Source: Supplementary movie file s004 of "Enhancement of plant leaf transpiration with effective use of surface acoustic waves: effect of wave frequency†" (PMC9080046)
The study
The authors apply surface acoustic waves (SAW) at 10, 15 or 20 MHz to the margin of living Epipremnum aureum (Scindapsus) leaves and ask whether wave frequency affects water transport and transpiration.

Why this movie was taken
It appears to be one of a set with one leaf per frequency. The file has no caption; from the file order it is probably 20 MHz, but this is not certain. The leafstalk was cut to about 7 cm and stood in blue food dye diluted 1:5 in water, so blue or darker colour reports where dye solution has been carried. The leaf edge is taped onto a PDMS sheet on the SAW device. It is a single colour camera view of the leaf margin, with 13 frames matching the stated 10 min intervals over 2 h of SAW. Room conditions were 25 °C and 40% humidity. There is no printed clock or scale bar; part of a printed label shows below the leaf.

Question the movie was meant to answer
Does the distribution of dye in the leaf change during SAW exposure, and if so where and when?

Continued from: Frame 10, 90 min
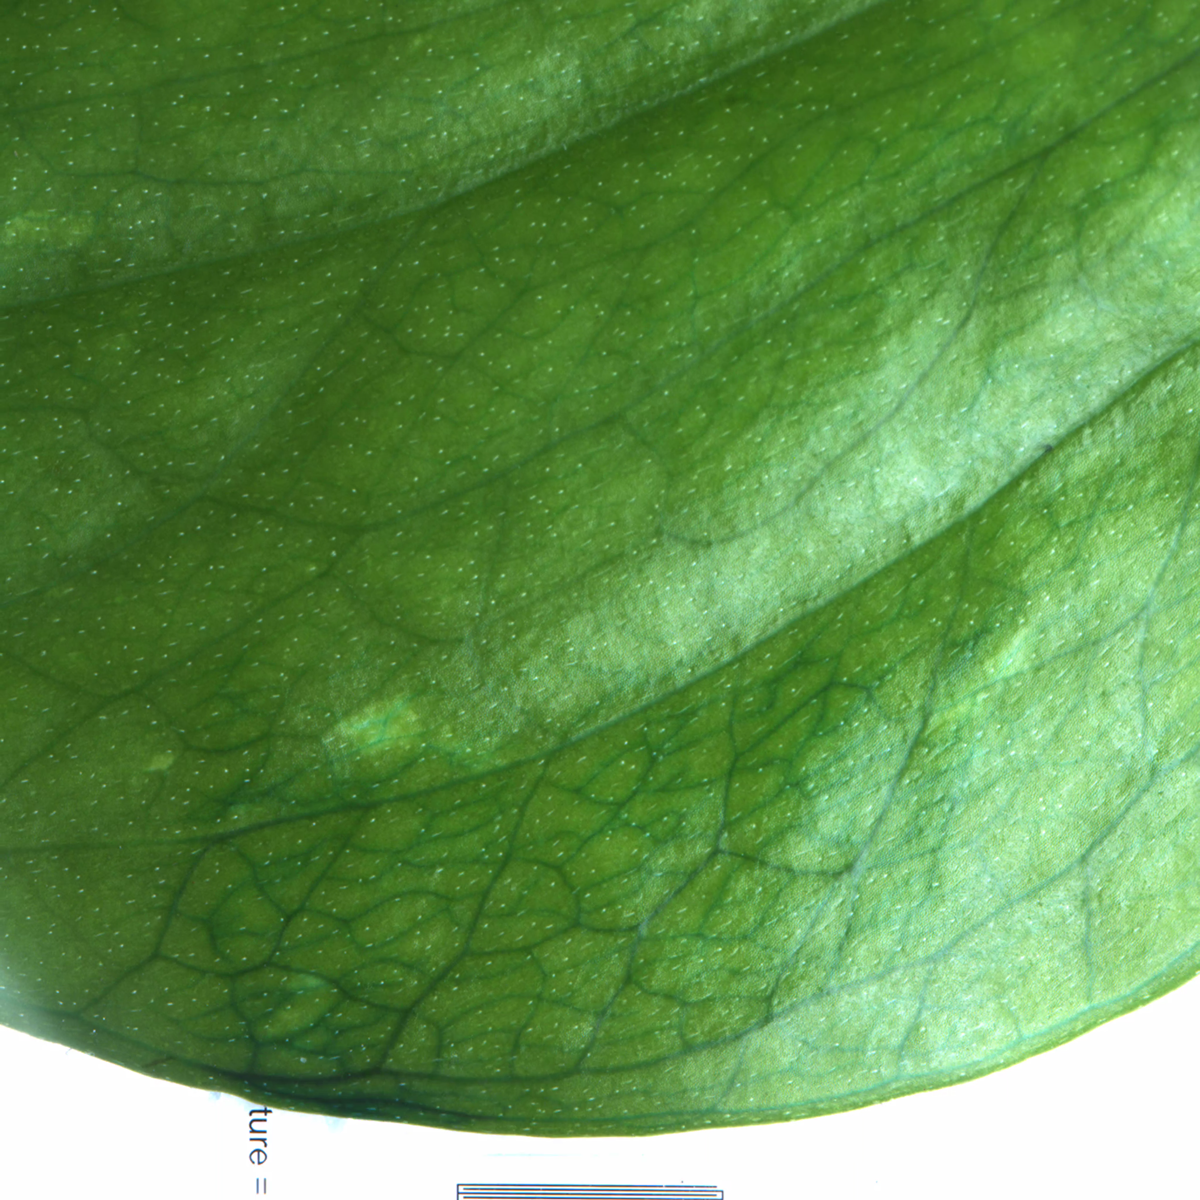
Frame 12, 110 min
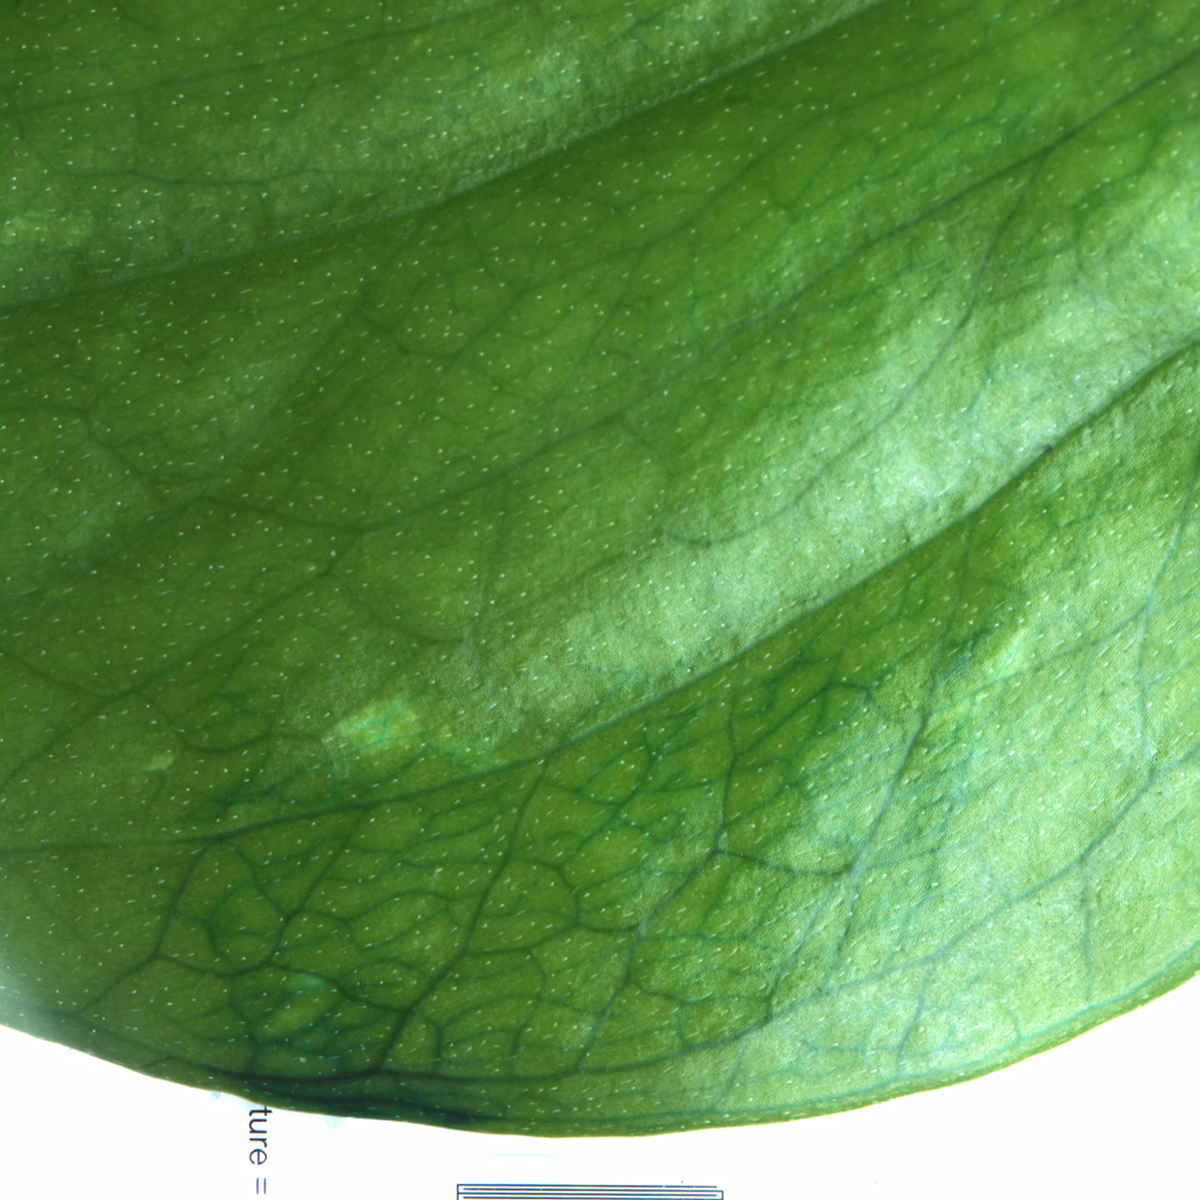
Dye is now spreading out of the finest veins at the darkest edge, although the veins themselves are close to a plateau in contrast. From 90 to 110 min the mesh keeps its layout and its branches gain almost nothing, yet the strip holding the parallel marginal veins and the smallest loops beside it darken at each step. The deeply stained area roughly doubles. The veins in this patch lose sharpness because the tissue between them is catching up in stain, and the patch extends along the edge and inward into the neighbouring loops.

This fits solution still arriving and losing water there, with dye carried from vein endings into adjoining walls and probably left behind by evaporation. Overlapping veins at different depths could add to the blur, but the same veins were separate earlier. Mesophyll away from this patch still shows little stain.

The blade has nearly stopped shifting: veins on the paler side hold their positions, and the pebbled sheen does not spread. That weakens progressive turgor loss as the cause of the 90 min movement and favours a brief settling or slip at the tape. A plateau in vein colour does not mean water flow has stopped, because already stained conduits can carry more solution without looking much darker.

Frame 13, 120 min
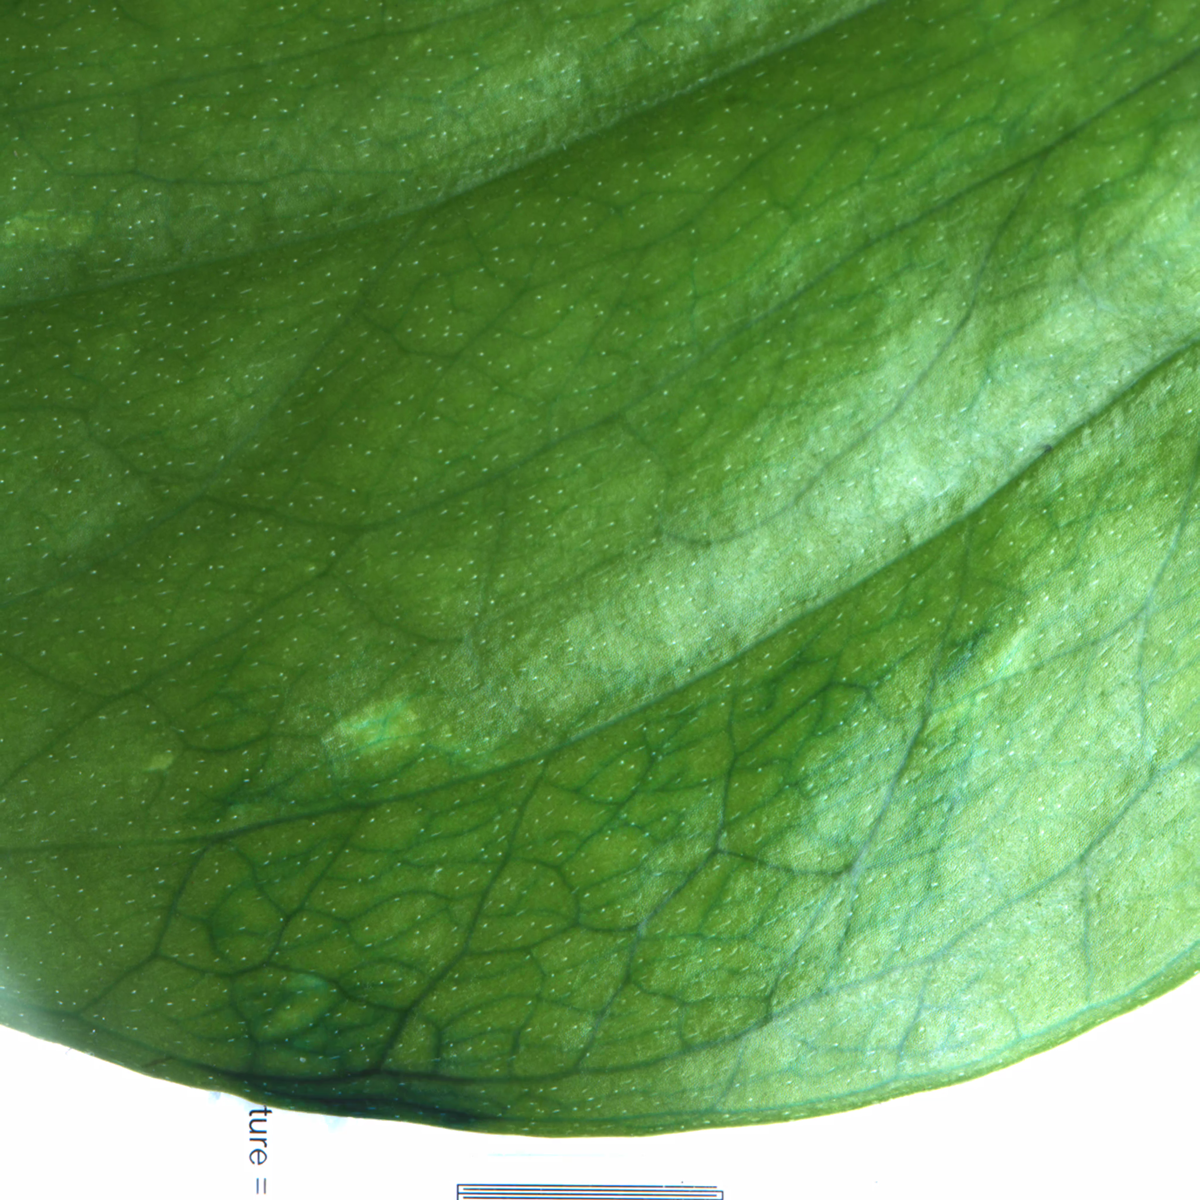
The margin is still taking up dye at the end of the SAW exposure, but in one local patch and no longer across the whole vein network. Between 110 and 120 min the parallel edge veins and the strip between them darken again, the smallest loops beside them become more evenly stained, and the deeply stained area grows by about 15 to 18% while the interior blade keeps its brightness. The mesh between the outermost lateral vein and the edge keeps the same branches and contrast, and mesophyll in its wider loops is still mostly unstained. Dye therefore spreads only a short way, probably through walls next to vein endings where evaporation strands it. The blade also holds its shape, which further weakens wilting as the cause of the 90 min shift.

Over two hours, then, dye distribution changed in two phases: filling of the marginal veins, mostly within the first hour, then a growing stain around vein endings at one stretch of edge that had not levelled off. Whether SAW sped up or localised this delivery needs an untreated leaf; comparing frequencies needs several leaves at each.

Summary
The cut leaf acts as a wick: evaporation from mesophyll walls normally pulls xylem water upward, and dye marks where solution has been carried. At 0 min no stained network is distinguishable. Interior veins gained most of their early contrast by 10 min. The branches and loops near the margin filled mainly from 10 to 20 min, and the cross-links between the outermost lateral vein and the edge by 40 min. This order fits bulk flow from wide to narrow conduits. After 60 min few new routes opened, and after 80 min vein contrast in the mesh stopped rising. Dye then built up around the veins: at the darkest edge, soft fringes were clear by 80 min and merged into a diffuse patch. Its deeply stained area more than doubled from 90 to 120 min and was still growing in the last interval. Dye was probably carried into adjoining walls and left there as water evaporated. At 90 min the device and leaf shifted together in one small step, without visible wilting.

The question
Yes, dye distribution changed during the exposure. Marginal veins filled mostly within the first hour; a local stain at one stretch of edge then grew through 120 min, with much weaker filling of interior veins. The electrode spacing, compared with the other two files, scales as 20 MHz against 15 and 10 MHz, so this is very probably the 20 MHz leaf. Both other leaves also develop their darkest stain at the margin near the electrodes, directly facing them, whereas this leaf's patch is centred to one side of them. In earlier work SAW raised dye delivery at the treated spot well above an untreated spot on the same leaf, including in this species (PMC5374464), so a SAW effect is plausible. No untreated leaf or pre-exposure period is included, and there is one leaf per frequency, so these movies show neither that SAW caused the pattern nor that frequency matters. Colour also does not measure transpiration.

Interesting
1. The stained mesh ends abruptly beside a marginal sector whose fine veins stay faint through 120 min. That sector may have a separate vein supply, blocked xylem or lower evaporation. The contrast is fairly certain, though local blur may exaggerate it; the cause is unknown. Clearing the leaf to trace its veins and imaging emboli would help.

2. In the smallest loops beside the darkest edge, tissue between veins keeps darkening from 80 to 120 min although vein contrast no longer rises. Dye may leave the xylem through walls and be stranded by evaporation, or membranes may be damaged. Leakage is likely; damage is speculative. Cross-sections with a wall-restricted tracer and a viability stain, with and without SAW, would separate these.

3. The darkest patch lies beside the electrodes rather than squarely in front of them. In rose leaves, dark spots first appeared around the SAW site rather than on it (PMC5374464), but an uneven contact with the PDMS or the local vein supply could also place it there. The offset is clear; its cause is unknown. Mapping contact and temperature along the margin, and moving the leaf relative to the electrodes, would test whether the stain follows the wave or the veins.

